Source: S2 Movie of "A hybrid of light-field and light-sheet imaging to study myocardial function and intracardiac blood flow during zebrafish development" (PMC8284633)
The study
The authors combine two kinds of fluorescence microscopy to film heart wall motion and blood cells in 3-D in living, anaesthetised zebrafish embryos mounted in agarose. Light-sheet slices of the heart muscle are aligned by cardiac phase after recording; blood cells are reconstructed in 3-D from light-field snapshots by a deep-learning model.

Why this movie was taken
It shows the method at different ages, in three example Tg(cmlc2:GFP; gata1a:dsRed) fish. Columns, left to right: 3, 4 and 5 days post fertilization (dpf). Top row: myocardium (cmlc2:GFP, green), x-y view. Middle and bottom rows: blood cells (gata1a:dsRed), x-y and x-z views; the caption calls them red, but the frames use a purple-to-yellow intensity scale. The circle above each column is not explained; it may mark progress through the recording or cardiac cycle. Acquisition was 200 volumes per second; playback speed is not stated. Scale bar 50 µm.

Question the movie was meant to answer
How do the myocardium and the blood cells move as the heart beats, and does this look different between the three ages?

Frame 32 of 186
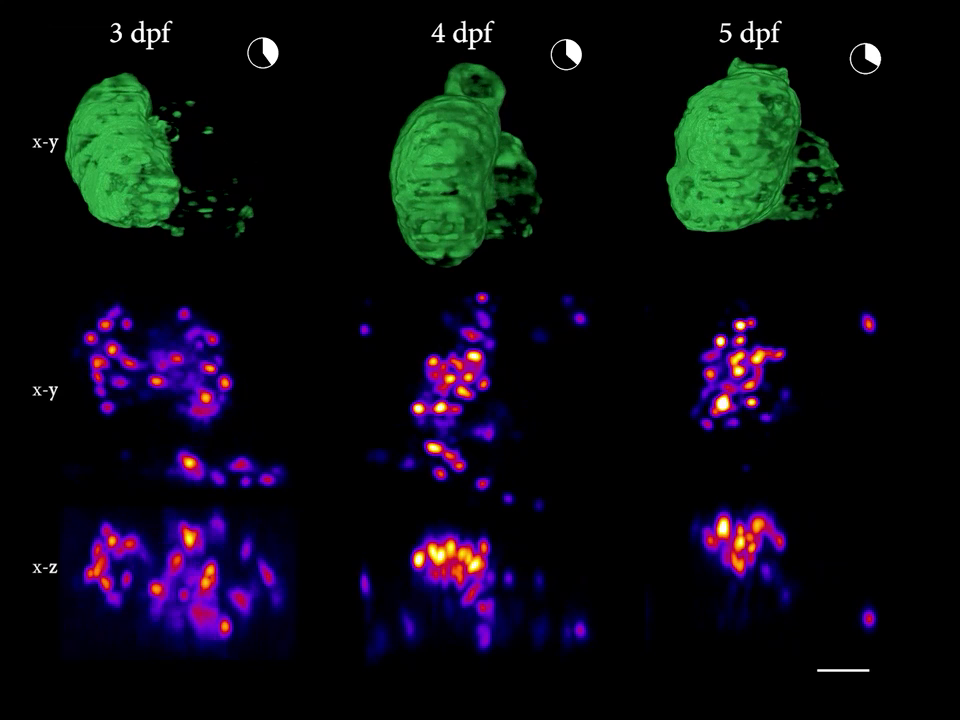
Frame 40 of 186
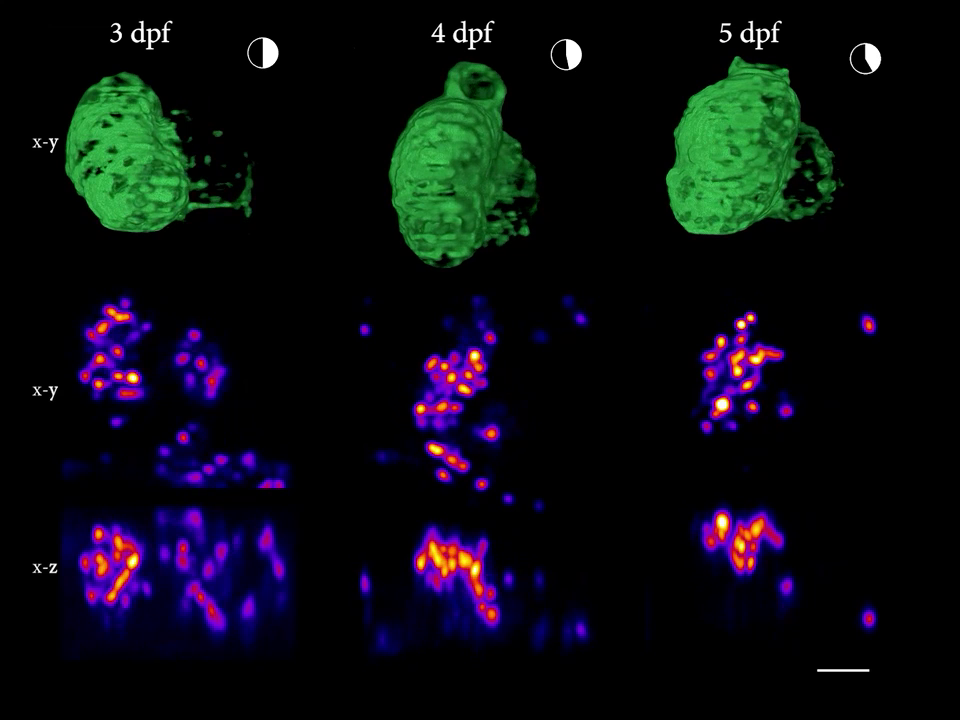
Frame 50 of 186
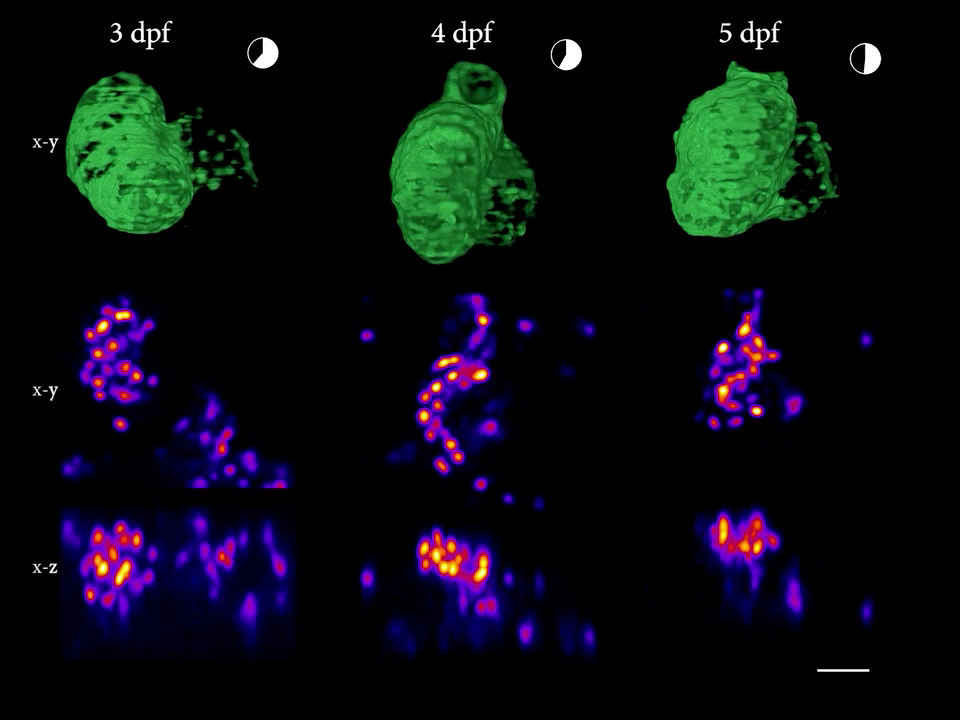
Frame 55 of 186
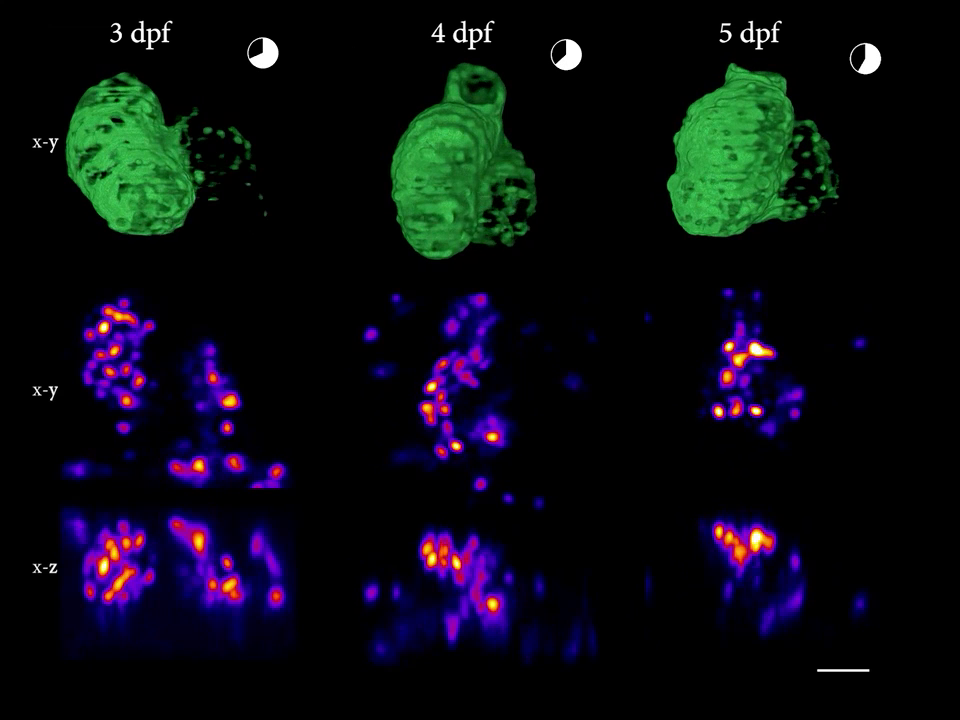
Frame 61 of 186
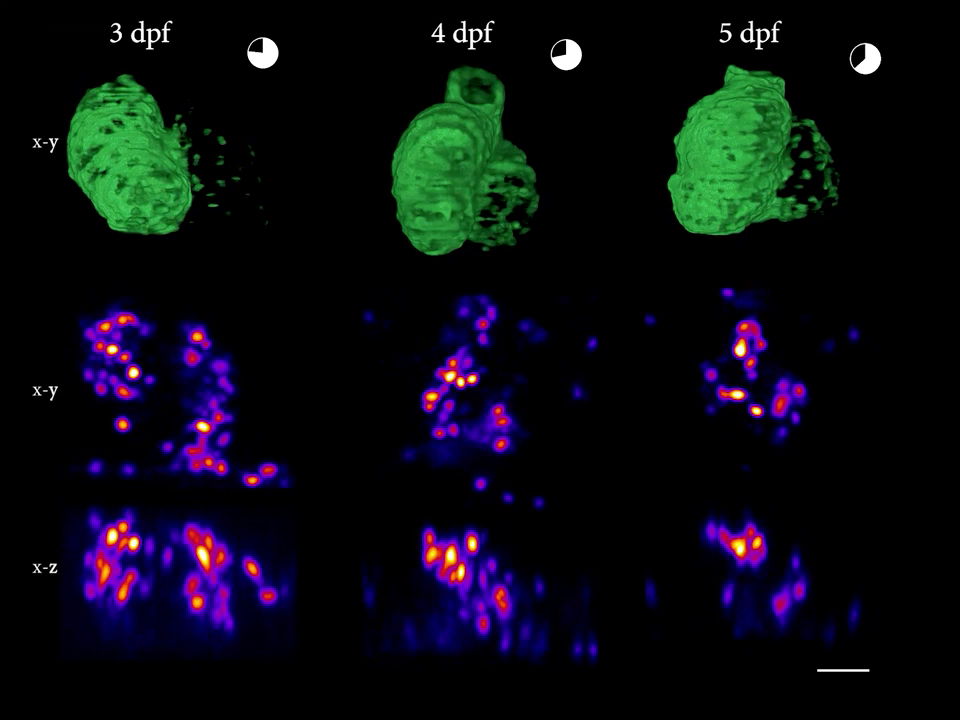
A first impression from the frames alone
Atrial blood goes backward into the inlet, then is taken back in by the same atrium. Seen: as the 3 dpf atrium empties (about 27-50 and again 107-124), part of its red-cell signal trails away from the ventricle and collects at the inlet. It then climbs back into the atrium as the wall relaxes (50-60, 124-138). The sequence repeats in both beats. Established: the embryonic atrium fills from the sinus venosus, and incomplete inlet closure permits reflux. Inference: part of the atrial stroke shuttles back and forth and adds nothing to forward output, so chamber emptying would overestimate output. Individual cells are not tracked, and veins could also deliver cells. The older inlets are poorly seen, so no age effect can be claimed.

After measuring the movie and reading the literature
Atrial blood appears to reflux into the inlet
In one 3-day-old zebrafish heart, blood cells at the base of the squeezing atrium move backward toward the venous inlet and are drawn back as it relaxes, a backflow already measured in another fish of about the same age.

The main gap comes first: no single cell was followed from the atrial body to the inlet and back (0 full loops). That needs 3-D tracks, and only rendered 2-D views were available. Reverse flux and inlet closure could not be measured either.

At 3 days the zebrafish heart pumps before its valves are complete. The first reader saw blood leave the 3 dpf atrium backward, gather at the inlet and climb back. In this one fish the reversal is real: in 2 of 2 beats cells at the inlet run outward, stop at about frames 45-48 and 122-125, and rise into the atrium. An atrial source was followed in 1 of 2 beats: a blob at the atrial base passes down a narrow stalk, y about 412 to 463, between frames 27 and 33. A later streak points the same way in both beats. Three tracks, first resolved at y 428-439 at the streak's lower end, turn at y 448-458 and finish at y 350-361. Their earlier place in the atrium is inferred.

Several measurements go the other way. Tracks crossing y=430 toward the inlet numbered 2 and 0, against 7 and 12 returning. Missed fast cells could explain this, but so could venous supply. Inlet brightness rose in beat 2 only, and total signal is not conserved. In S4, fish 2 empties without clear trailing; fish 1 is similar and fish 3 suggestive, both judged without tracking. The 4 and 5 dpf hearts cannot be judged.

Veins as sole source are disfavoured, because visible vein cells move away during gathering, but a vein out of view remains possible. Splicing was tested and rejected. Tissue movement may add to the vein-cell shift.

The source paper reports reversal across the valves and reduced net forward flow, plotted from the AV canal onward. The parts opened do not show atrium-to-inlet reflux; Fig 2, S1-S6 Figs and s012 were not opened. The phenomenon is nevertheless in print: PMC5946799 measured regurgitation from atrium into sinus venosus in one fish of about 3 days, 0.101 nL per beat against 0.239 nL net. That supports the reader's idea that atrial emptying overstates output, which this movie itself does not test.

So reflux is the likeliest reading for this fish, about 80%, and it is already known. Only a hint of two phases and of variation between fish remains, neither tested.

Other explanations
1. Gathering and returning cells come mainly from veins (about 8%). For: return crossings (7, 12) far exceed inward crossings (2, 0); a vein outside the view could deliver. Against: visible vein cells move away during gathering, and a blob comes down from the atrium in beat 1.
2. Displacement of tissue rather than flow (about 7%). For: vein cells move out and back by about 20-30 µm almost reversibly; wall not resolved. Against: the stalk blob moves about 20 µm per frame while nearby inlet cells barely move (frames 29-31).
3. Reconstruction or montage artefact (about 5%). For: near mirror symmetry at the turn, streaks, a deep-learning reconstruction, truncation at y about 486. Against: inlet mirror correlation decays 0.91, 0.69, 0.52 to 0.15, neighbouring columns are not mirrored, and beats differ (lag-76 correlation 0.18-0.53). Network error on fast cells was not tested.
4. Compatible alternative: the late streak may be atrioventricular backflow passing through the atrium. Not separated; the authors' S4 arrow marks a similar moment. It does not explain the event at 28-33.

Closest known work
PMC5946799 (passages opened): nearest. SPIM-microPIV in one fish of about 3 days; Fig 9 legend defines negative flow as 'regurgitation, out of the atrium and back into sinus venosus'; 0.101 nL per beat regurgitated, 0.239 nL net (about 30% of forward volume, my arithmetic). Same: age, place, direction. Differs: phase-averaged flow at a mid-atrial plane, not individual cells in consecutive beats. Left as new: only a hint of two reflux phases and fish-to-fish variation.
PMC2773122 (passages opened): retrograde flow ventricle to atrium at the AV canal, 36-58 hpf; different valve.
PMC9409458 (passages opened): review of retrograde flow in early hearts.
PMC6831700 (abstract only): retrograde AV flow after valve damage.

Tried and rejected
Mirrored frames at the turn: rejected. First beat replayed as second: rejected (lag-76 correlation 0.18-0.53). Frozen tail after 155: real, excluded. Reflux fraction from displayed intensity: abandoned, signal not conserved. Line-crossing counts as a flux: unreliable and unfavourable (y=430 inward 2 and 0, outward to atrium 7 and 12). Tracks in the 3 dpf beat-2 window that begin at (207,448) and end at (239,474) jump between peaks and were not used. Age effect: not testable.

